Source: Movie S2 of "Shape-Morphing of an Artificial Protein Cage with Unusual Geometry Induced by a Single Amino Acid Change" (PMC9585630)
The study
The authors build artificial protein cages from TRAP, a bacterial protein that forms rings of 11 identical monomers. Rings carrying one introduced cysteine per monomer (here S33C) are mixed with a gold(I) compound, which can link cysteines on neighbouring rings. They study the structure and stability of the resulting cages.

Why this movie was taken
To look at single purified cages on mica in buffer (50 mM Tris pH 7.9, 50 mM NaCl) by high-speed atomic force microscopy, most likely without the reducing agent DTT, as the counterpart to a movie with DTT. No cells or fluorescent markers; colour represents the AFM signal, with brighter meaning higher in the unfiltered image. Left: unfiltered image. Right: the same field processed, apparently with a high-pass FFT filter and 10-frame averaging to bring out surface detail. 1 frame per second, printed clock 0 to 181 s. Each panel about 80 nm wide; scale bar 20 nm.

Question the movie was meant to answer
What shape and surface features do the cages have, and do these change during imaging?

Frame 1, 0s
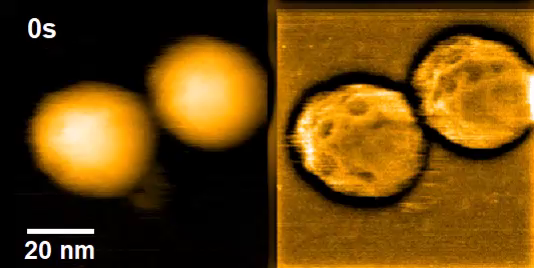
Two protein cages lie side by side on mica, both intact at this resolution: each is a rounded, closed-looking dome with no visible breach. Each wall is built from TRAP rings, 11 identical monomers around a central hole. The S33C cysteines of neighbouring rings should be joined by S–Au(I)–S bridges, so a few gold atoms at each contact replace the broad protein interfaces of natural capsids. From related structural work, TRAP cages contain about 20 to 24 rings and measure about 22 nm across; moving the cysteine changes the angle between rings, and so the cage geometry. The domes look nearer 35–38 nm wide, largely because the tip broadens tall objects, perhaps with some flattening.

The filtered view shows separate dark depressions in a continuous raised network, clearest on the cage at left. They are probably ring holes or gaps between rings, but this frame cannot assign them or count rings. Faint, streaky material beside that cage suggests a small, loosely held piece, possibly a free ring or fragment, of unknown origin.

Thiol reductants such as DTT can compete for Au(I) and dismantle TRAP cages. Presumably without DTT here, the test is whether the bridges hold the shell together under repeated tapping.

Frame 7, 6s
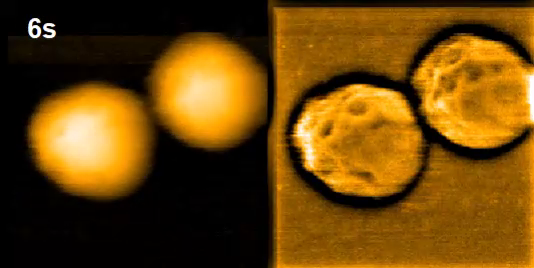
The loosely held material beside the left cage leaves within about three seconds, while both cages stay whole. It forms a faint patch against the cage's flank at 0 s and 1 s, breaks into scattered streaks at 2 s, and is gone from the unfiltered scans from 3 s onward. This suggests something weakly adsorbed that shifted between scan lines and then desorbed or was pushed away by the tip. Its slower fade in the filtered view is probably lag from frame averaging. At roughly 9 nm across at 1 s, it could be a free TRAP ring (about 8 nm wide in crystal structures), but another protein fragment would also fit.

The neighbouring cage wall shows no new notch or loss of height, so nothing here indicates that it shed a ring. The main depressions keep their places on both cages, as expected if the gold-linked rings hold a fixed arrangement, although overlapping averages make six seconds a weak test of that.

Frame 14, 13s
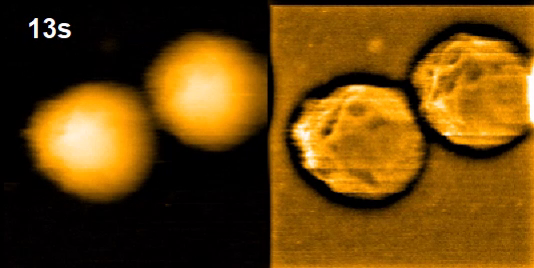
The left cage is losing its even roundness high on its upper left side, where the shell drops locally beside the summit. The small depression there draws out into a narrow groove between about 5 and 9 s and stays from scan to scan, while the upper wall steps inward. The neighbouring cage shows no such step at that level. One or a few rings may have tilted or been pressed inward as gold bridges at that spot flexed or broke under tapping, opening a seam; outright loss of a ring is possible, but no open hole is resolved.

The lower margin on the same flank also flattens, by about half a nanometre, and by 10–13 s it shows a shallow shoulder. The neighbouring cage's margin flattens on the same side over the same seconds, a little less, so a changed tip or poorer edge tracking probably explains part of that outline change. The local groove is better evidence for ring movement than the outline is.

A faint spot, roughly 4–5 nm wide, settles on the mica between the cages by about 10 s and stays put. It looks smaller than an intact TRAP ring, and nothing links it to the flank.

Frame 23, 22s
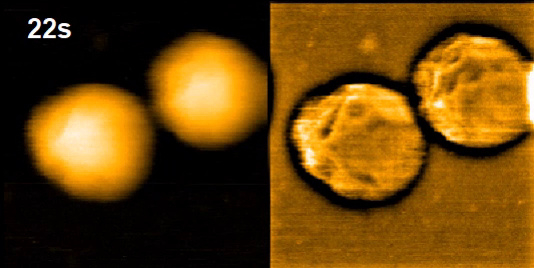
The left cage holds together with its flank defect contained: the sunken patch neither spreads nor opens into a resolved hole. Its upper left margin flickers from scan to scan, looking smoother at 22 s than at 13 s, but on average it stays as flat as it became by about 10 s. The displaced rings have therefore probably not returned to their starting place.

Higher on the same cage, a straighter step now bounds the summit, and the groove beside it persists at its 13 s length. A seam between neighbouring rings, loosened where some gold bridges gave way, would fit, with the remaining bridges carrying the load.

The right cage also keeps its main pattern, but its depressions look more linked and its outline slightly more angular at 22 s. Similar trends on both cages keep a changing tip in play, especially for the outline.

A faint patch touches the left cage's lower right flank at 14 s and its lower edge at 16 s, as a free TRAP ring or fragment skating along the cage might, but no wall shows a matching gap. The small spot on the mica remains bound.

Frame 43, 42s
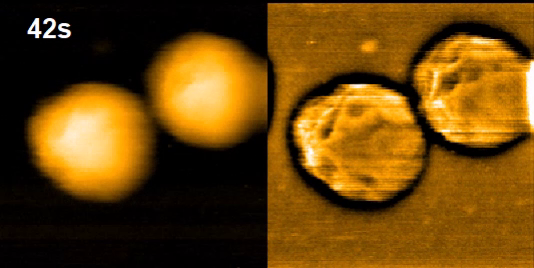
Both cages withstand another 20 seconds of tapping with their overall size preserved, so enough gold bridges still hold each shell together. The clearest local change is on the right cage: the depression near its left flank darkens from about 29 s and deepens mainly between about 35 and 42 s. The matching part of the left cage does not drop at that time, so a changed tip alone explains this poorly. A ring tilting inward beside a loosened contact would fit, although it could also be relief that a sharper tip now reaches.

On the left cage, the groove beside the summit neither lengthens clearly nor opens, which fits a stable seam between rings better than a spreading crack. A shallow trough across its summit becomes more distinct, and the summit edge looks more notched by 42 s.

A faint patch, roughly 7 nm wide, sits against the lower edge of the left cage from 25 to 34 s and is gone by 35 s. A free TRAP ring or fragment, briefly adsorbed there, would fit. No matching gap appears in the wall, so shedding is unproven. The smaller spot on the mica stays bound.

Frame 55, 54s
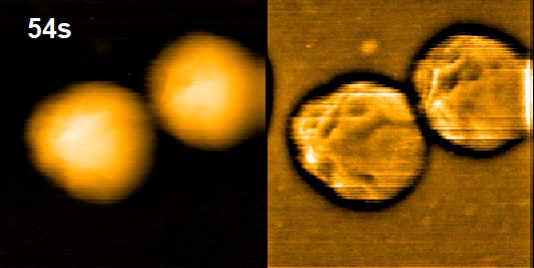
The left cage looks a little more angular, but its shell stays closed and its lower left wall moves only slightly. That flank, already rather flat at 42 s, shows a shallow notch at about 48 s and is a straighter edge by 54 s. The margin moves inward by only a few tenths of a nanometre, about the same as its earlier wavering, so this need not be a lasting collapse. The right cage's margin does not sink on the same side. A few rings flexing on their gold bridges would fit, and ring loss cannot be shown.

The trough across the left summit stands out more clearly, perhaps because rings on either side of a seam now sit at slightly different angles. The older groove beside it does not lengthen, and its lower end becomes shallower from about 44 s, so that part of the seam may have closed a little.

The right cage keeps its paired depressions in place, including the one that deepened by 42 s. The comb-like edges in its filtered view at 54 s probably reflect averaging over a small lateral shift, not damage. The small spot remains bound to the mica.

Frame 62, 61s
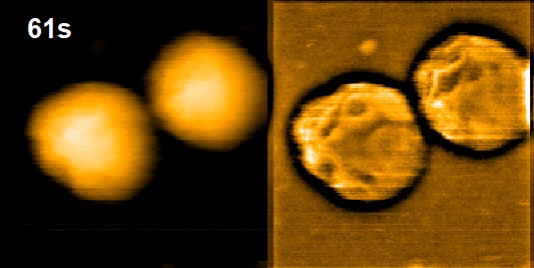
The left cage gives briefly at its lower left flank, where the flattened wall becomes a distinct notch at 60 and 61 s while the rest of the shell keeps its shape. The dent shows higher on the wall at 56 s, is softer at 58 s, then cuts into the outline for these two scans. The notch is roughly 8–10 nm across, about one TRAP ring, but the margin moves inward by only about half a nanometre beyond its earlier position. So shallow a dent suits one or a few rings hinging on their remaining gold bridges better than a missing ring. No piece is seen leaving and no opening into the cavity is resolved. The imaged field is shifted slightly between 60 and 61 s, so a disturbed scan could exaggerate the notch.

The right cage stays rounded on the same side, which favours local give over a changed tip. On both cages the main depressions and grooves hold their places, and the seam-like trough on the left summit does not extend toward the notch. The gold-linked shell therefore tolerates a local defect without unravelling.

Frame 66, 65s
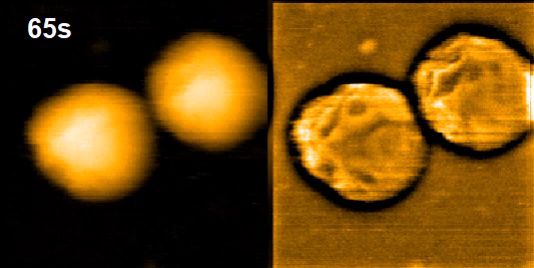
The left cage partly refills its notch almost at once: by 62 s the lower left margin is back close to its shape before 60 s, and it wavers there through 65 s. A dent remains higher on the wall beside the wedge-shaped summit, neither deepening steadily nor spreading. A patch of one or a few rings hinged on surviving gold bridges could spring back this way, and a return within one scan argues against a cleanly lost ring. I would not call it repair, because the change is small and a disturbed scan could have added to the deepest notch.

At 65 s the left edge of the same cage steps abruptly between neighbouring scan lines, perhaps a brief wall movement or a tip-tracking slip; one scan cannot decide. No fragment is seen leaving. The grooves and depressions on both cages keep their places, and the right cage stays rounded, so the remaining linkages still carry the load around a local weak point.

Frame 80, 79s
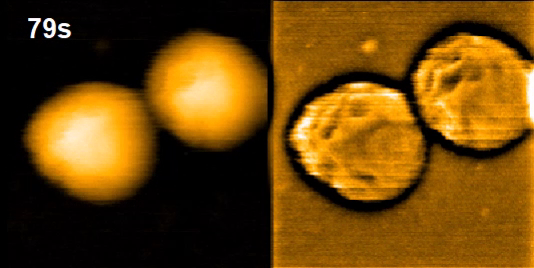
The left cage keeps its shell closed and looks more tapered, with a blunt corner between its two flattened left flanks. Much of this taper may not be protein: from about 66 s the left margins of both cages reach roughly half a nanometre further out together, as a blunter tip or poorer edge tracking would produce. The lower left notch still shows in the summit and wall through about 74 s, then becomes shallower, and by 77–79 s that flank is a nearly straight slope. Rings hinged on surviving gold bridges may have shifted into a flatter arrangement there, which fits a displaced patch better than a lost ring, although material pressed into the dent would look similar.

In the filtered view, the right cage's left-flank depressions look more broken up, but ragged edges from averaging make new seams doubtful. The left cage's trough and main groove stay in place, its smaller depressions only blur, and no piece is seen leaving.

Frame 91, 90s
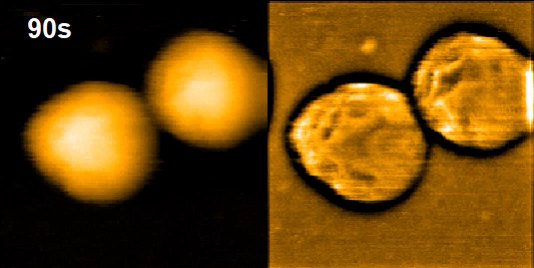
The left cage settles through another 11 seconds of tapping with its tapered outline and closed-looking shell unchanged. Its lower left flank flickers from scan to scan but, at mid height, is slightly fuller than at 66–76 s, so the old dent is not progressing. Flexing of a few rings on surviving gold bridges would explain the flicker, although edge tracking by the tip could contribute. Both cages' left margins stay extended together, so the taper remains weak evidence of protein movement.

Low on that flank, the filtered view shows the same small depression, and the one nearer the base, that have been there since well before the notch. Strain has therefore not opened new contacts that can be resolved. The summit looks less wedge-shaped by 90 s, and its trough is fainter. Rings around the seam may have settled to more even heights, but a slightly blunter tip would also smooth this relief.

The right cage keeps its paired left-flank depressions. Brief streaks on the mica beyond it, seen late in the interval, could be mobile protein or scan noise; neither cage shows a matching loss. The small spot remains bound.

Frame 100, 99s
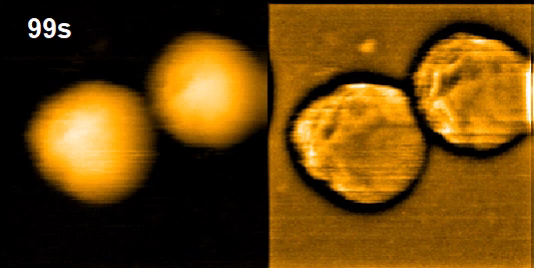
Both cages keep their shells closed, but the left cage's lower left flank dents briefly again at 91–92 s and fills by 93 s. A shallow cut of this kind, gone within a scan or two, suits rings hinging on surviving gold bridges, and the right cage shows no equivalent. A weaker dip appears near 98 s.

In the filtered view, the small depression low on that flank and the larger one nearer the base both become shallower by 99 s, while the main groove beside the summit persists. The unfiltered scans also show the basal depression growing shallower from about 97 s, so averaging is not the whole cause. Those rings may have settled more level.

By 96–99 s both summits show a clearer slanted edge on their upper left sides, and both left margins draw back together by a few tenths of a nanometre. These shared changes, which coincide with a shift of the imaged field at 97 s, point more to the tip or tracking than to rings.

A second faint spot, about 5 nm wide, appears on the mica beside the bound one at 92–94 s, then nearer the left cage at 95–97 s. A small, weakly adsorbed fragment hopping between sites would fit, but its source is unknown and neither wall shows a matching gap.

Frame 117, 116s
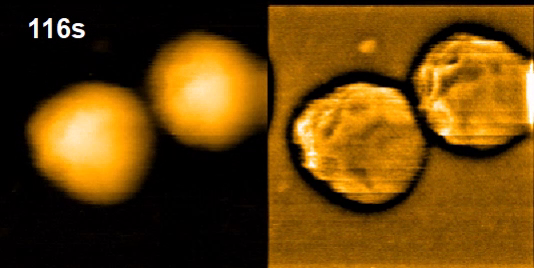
The left cage keeps flexing within its deformed but closed form, as its surviving gold bridges continue to hold the ring network together. Its lower left flank wavers between a slight dent and a fuller slope through 116 s without a steady trend.

Its upper shell begins to change more. From about 111 s the highest part of the summit shrinks by roughly a tenth, while the right summit does not. Rings near the top may be settling inward.

In the filtered view, a depression near the base of the weakened flank is clear again by 105–108 s, but it lies 2–3 nm closer to the summit than the earlier one and is shallower. The two are not clearly the same feature, so the ring surface there may have rearranged, though scan streaks make its outline uncertain. The trough across the summit stays visible.

The right cage keeps its flank depressions, and the slanted summit edge seen on both cages at 99 s softens there by 116 s. A faint patch, roughly 5 nm wide, lies on the mica above the left cage from 100 to 102 s and is gone by 103 s. It is probably the same weakly held fragment seen hopping there at 95–97 s, and neither wall shows a matching gap.

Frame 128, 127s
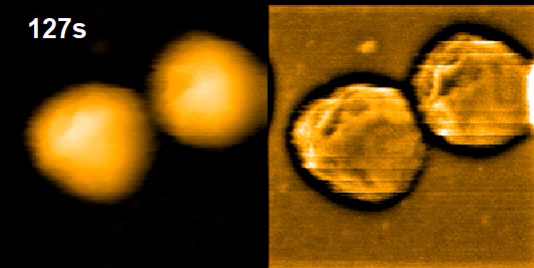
The left cage's upper shell settles lower while both gold-linked shells stay closed. The highest part of its summit, already shrinking from about 111 s, loses a further tenth or more of its area by 127 s, and its lower right wall looks straighter. Rings near the top and along the lower flanks have probably tilted inward on surviving bridges, flattening the dome without opening it. The right summit also dips, by about a tenth, late in the interval, so a change in tip or tapping may contribute.

The lower left flank is nearly straight throughout, with no new notch. By 127 s the slanted edge beside the summit is sharper again on both cages, and in the filtered view the groove next to it looks darker on each. This edge has now come, softened and returned on both together, which favours a changing tip over rings moving in step. The left cage's small lower-flank depression blurs over the same period.

The left cage's right margin turns ragged from about 120 s, probably poor edge tracking, though slight yielding there is possible. The small spot stays bound, and very faint specks on the mica could be protein fragments of unknown source.

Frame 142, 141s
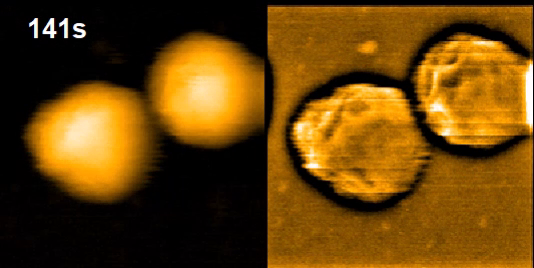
The left cage yields at its lower left flank, where the wall moves inward by about half a nanometre at mid height and turns slightly concave from about 135 s. Unlike the two-scan notch at 60–61 s, this dent stays from scan to scan through 141 s, and the right cage's margin does not sink on that side. One or a few rings there have probably tilted inward on surviving or weakened gold bridges. No hole is resolved, so ring loss cannot be shown.

The summit also stays lower and smaller than at 110 s, whereas the right summit regains its size by about 132 s. That makes a lasting settling of the left shell more likely than a tip change alone. Its upper left wall flickers and looks flatter at 139–141 s, leaving the cage more triangular. The groove beside the summit keeps its place without lengthening.

The slanted summit edge softens on both cages by 141 s, again favouring the tip for that feature. The left cage's lower right margin stays ragged, with small projections at 134 and 139 s; loosely held protein is possible, but poor tracking is likelier. At 141 s, faint streaks beside the bound spot could be a mobile fragment. Neither wall shows a matching gap.

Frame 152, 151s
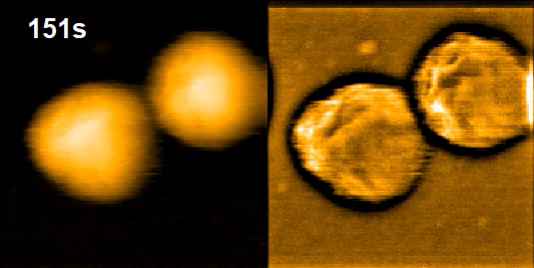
The left cage's upper shell gives way locally at 146–147 s: the raised strip between the main groove and the small depression beyond it sinks within about two scans and stays down. The two hollows now join into one broader depression beside the summit, and the same place on the right cage does not drop. A ring, or part of one, probably tilted inward as gold bridges on one side flexed or broke; a lost subunit or fragment is possible, but no piece is seen leaving and no hole into the cavity is resolved. In the filtered view the change appears as a groove that broadens while the small depression beyond it loses its own outline.

The upper left wall flexes over the same seconds. It rounds out at 143–144 s, straightens around 147–149 s, and by 151 s is gently convex, so the margin recovers while the hollow above it does not. Both cages' margins look ragged at 148–149 s, so uneven edge tracking probably adds to the wavering.

The small depression low on the left flank fades, and the summit trough stays visible. The right cage keeps its outline and flank depressions. The streaks beside the bound spot are gone by 143 s, as expected for weakly held material, and the spot remains.

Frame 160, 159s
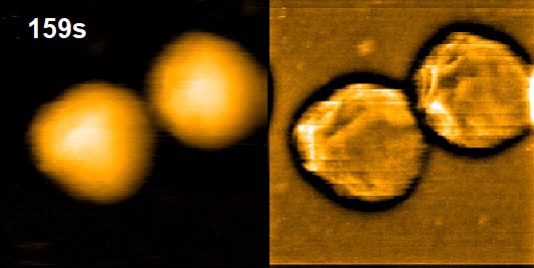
The left cage keeps flexing at its two weakened left flanks while its gold-linked shell stays closed. Both flanks straighten at 154–155 s, fill out at 156 s, then flatten again at 158 s, when the upper wall shows a shallow shoulder that is still faint at 159 s. Rings around the blunt corner between these flanks may be rocking as one patch on surviving gold bridges. Because the shape reverses within a second or two, this movement is not progressive collapse, and uneven edge tracking could produce part of it, since the right cage's outline also looks slightly more angular by 159 s.

By contrast, the broad hollow beside the summit does not reverse. The strip that sank at 146–147 s stays down, and the filtered view shows one slanted depression with sharper borders where the groove and its neighbour used to be separate. A ring held in a new, tilted position would explain a lasting change amid a flickering outline. The summit trough stays visible.

The right cage keeps its flank depressions. The small spot remains bound to the mica, and neither cage visibly sheds a piece.

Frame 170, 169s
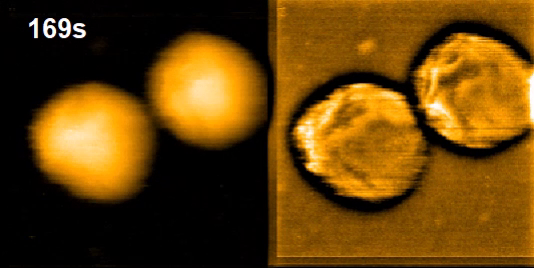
The left cage recovers some of its outer roundness as its upper left wall fills out again, with its gold-linked shell still closed. That wall is straight with a faint shoulder at 159–161 s, looks gently sloped through 164–167 s, and is convex by 169 s. The lower left flank stays flattened and slightly concave, so the two weakened flanks no longer change together, which weakens my suggestion at 159 s that they rock as one patch. Rings on the upper flank may be tilting back on surviving gold bridges, but the right cage also looks rounder at 169 s, so better edge tracking probably contributes.

The hollow beside the summit does not share this recovery. It begins to deepen again from about 164 s, and its inner part sits lower by 169 s, while the same region of the right cage shows no such fall. In the filtered view it is a wide, patchy depression. Rings there have probably tilted further inward, even as the wall below them pushes out; the averaged field's borders shift from about 166 s, so its exact outline is uncertain.

The left summit broadens toward its weakened side. The right cage keeps its flank depressions, the small spot stays bound to the mica, and no piece is seen leaving.

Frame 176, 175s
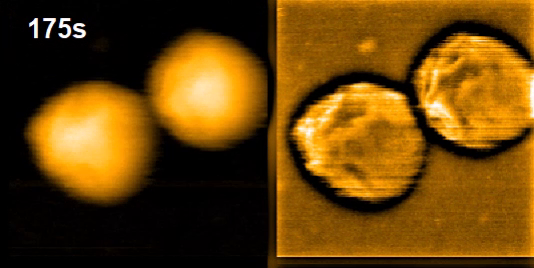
The left cage loses the roundness it had at 169 s and returns to a tapered form, with its gold-linked shell still closed. The upper left wall straightens within one scan, at 170 s, then gradually fills out a little through 174–175 s, leaving a blunt corner between the two weakened flanks. The "recovery" I described at 169 s was therefore brief, either rings rocking on surviving gold bridges or partly a change in edge tracking. The right cage stays rounded, which favours a local soft patch, but the left cage's ragged margins limit how much of the motion can be assigned to protein.

The surface above keeps sinking: the broad hollow beside the summit deepens further between about 169 and 173 s and stays deep. On the lower left side, the filtered view brings out a depression at a new place, about 5 nm closer to the summit than the one seen near the base early in the movie. Together these suggest that a few rings on the left side now sit at different angles from those at the start, rather than in the same arrangement merely blurred.

The lower left flank is slightly concave at 170 s and varies afterwards, with no progressive collapse. The bound spot remains, and neither cage visibly sheds a piece.

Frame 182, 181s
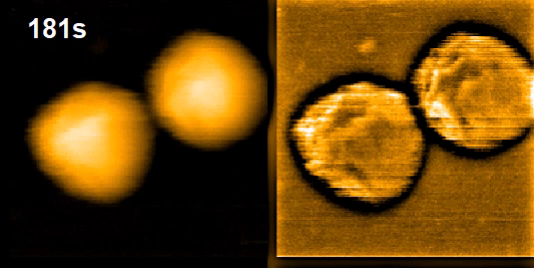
Both cages finish the movie with their gold-linked shells closed. Over these last six seconds the left cage keeps its tapered shape, with its upper left wall somewhat fuller than in the 150s and changing no more than the flicker between scans. Its summit keeps a broad extension toward the weakened side through 179 s, then narrows into a slanted wedge at 180–181 s. Rings beside the summit may have tilted inward slightly, but slanted edges have come and gone on both cages before, so two scans cannot separate ring movement from the tip.

In the filtered view, the broad hollow beside the left summit and the shifted depression low on its flank persist despite ragged edges. The right cage's flank depression remains within about 1.5 nm of its starting place. The bound spot remains.

Across 181 s, the left cage changes in two ways: its margin flexes back and forth, while its top settles and its surface hollows merge or shift without returning. The right cage changes less, mainly by deepening one flank depression by about 42 s. Enough gold bridges evidently survive to hold both shells together under tapping, though loss of a single ring or individual bridges cannot be excluded.

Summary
TRAP cages are hollow shells of 11-subunit protein rings. In this S33C version, gold(I) should bridge cysteines on neighbouring rings, so a few small contacts hold the shell together. Two cages begin as rounded, closed-looking domes (0 s). Loose material beside the left cage leaves by 3 s. A groove forms beside the left summit at about 5–9 s, while the upper left margins of both cages flatten slightly. A depression on the right cage deepens by about 42 s. The left cage's lower left wall notches briefly at 60–61 s and 91–92 s. From about 111 s its summit shrinks and settles lower, and from about 135 s its lower left wall turns slightly concave. At 146–147 s the strip between the groove and its neighbouring depression sinks, joining them, and this hollow deepens again at about 164–173 s. The left margin meanwhile flexes back and forth. A few rings tilting on surviving gold bridges would explain this. Both shells still look closed at 181 s, and neither visibly sheds a piece.

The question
The movie answers this partly. It clearly shows rounded, dome-like cages, about 35–38 nm wide after tip broadening, with depressions in a raised network (0 s). The features do change. On the left cage the summit's highest area falls by about a quarter between the start and 130–140 s, two depressions merge (146–147 s), and one low on the flank ends about 5 nm from where it began. The right cage keeps its outline where it lies within the field and changes less. Some outline changes, such as the flattening at 5–10 s and the extra taper at about 66–97 s, appear on both cages and probably reflect the tip or tracking. Individual rings cannot be counted, so the holes, seams and broken bridges remain unassigned. In the companion movie, apparently with DTT, a round cage collapses to a low heap within seconds about 100 s into the run; nothing like that happens here. Two cages cannot establish general stability.

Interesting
1. The left cage's top changes in lasting steps (from about 111 s, 146–147 s and 164–173 s) while the shell stays closed. Missing bridges or a misplaced ring could create a weak patch; orientation on mica could do the same. I am fairly sure the change is local and lasting, but unsure why. Force mapping of many cages, with cryo-EM classification of the same batch, would test this.

2. The left wall partly recovers within seconds (62, 156 and 169 s), then flattens again. Sparse gold bridges may act as hinges that let rings tilt without separating. My confidence is low to moderate: the movements are about half a nanometre, and tracking noise is close to that. Varying tapping force, scan angle and scan speed would separate tip effects from protein motion.

3. Patches 5–9 nm wide come and go, one apparently hopping along the mica toward the left cage (92–102 s), and a 4–5 nm spot stays bound from about 10 s. Some could be free rings or fragments from the preparation or damaged cages. Their identity and source are uncertain. Imaging purified rings and cage-free buffer, and checking for free rings by native gel or mass photometry, would help.

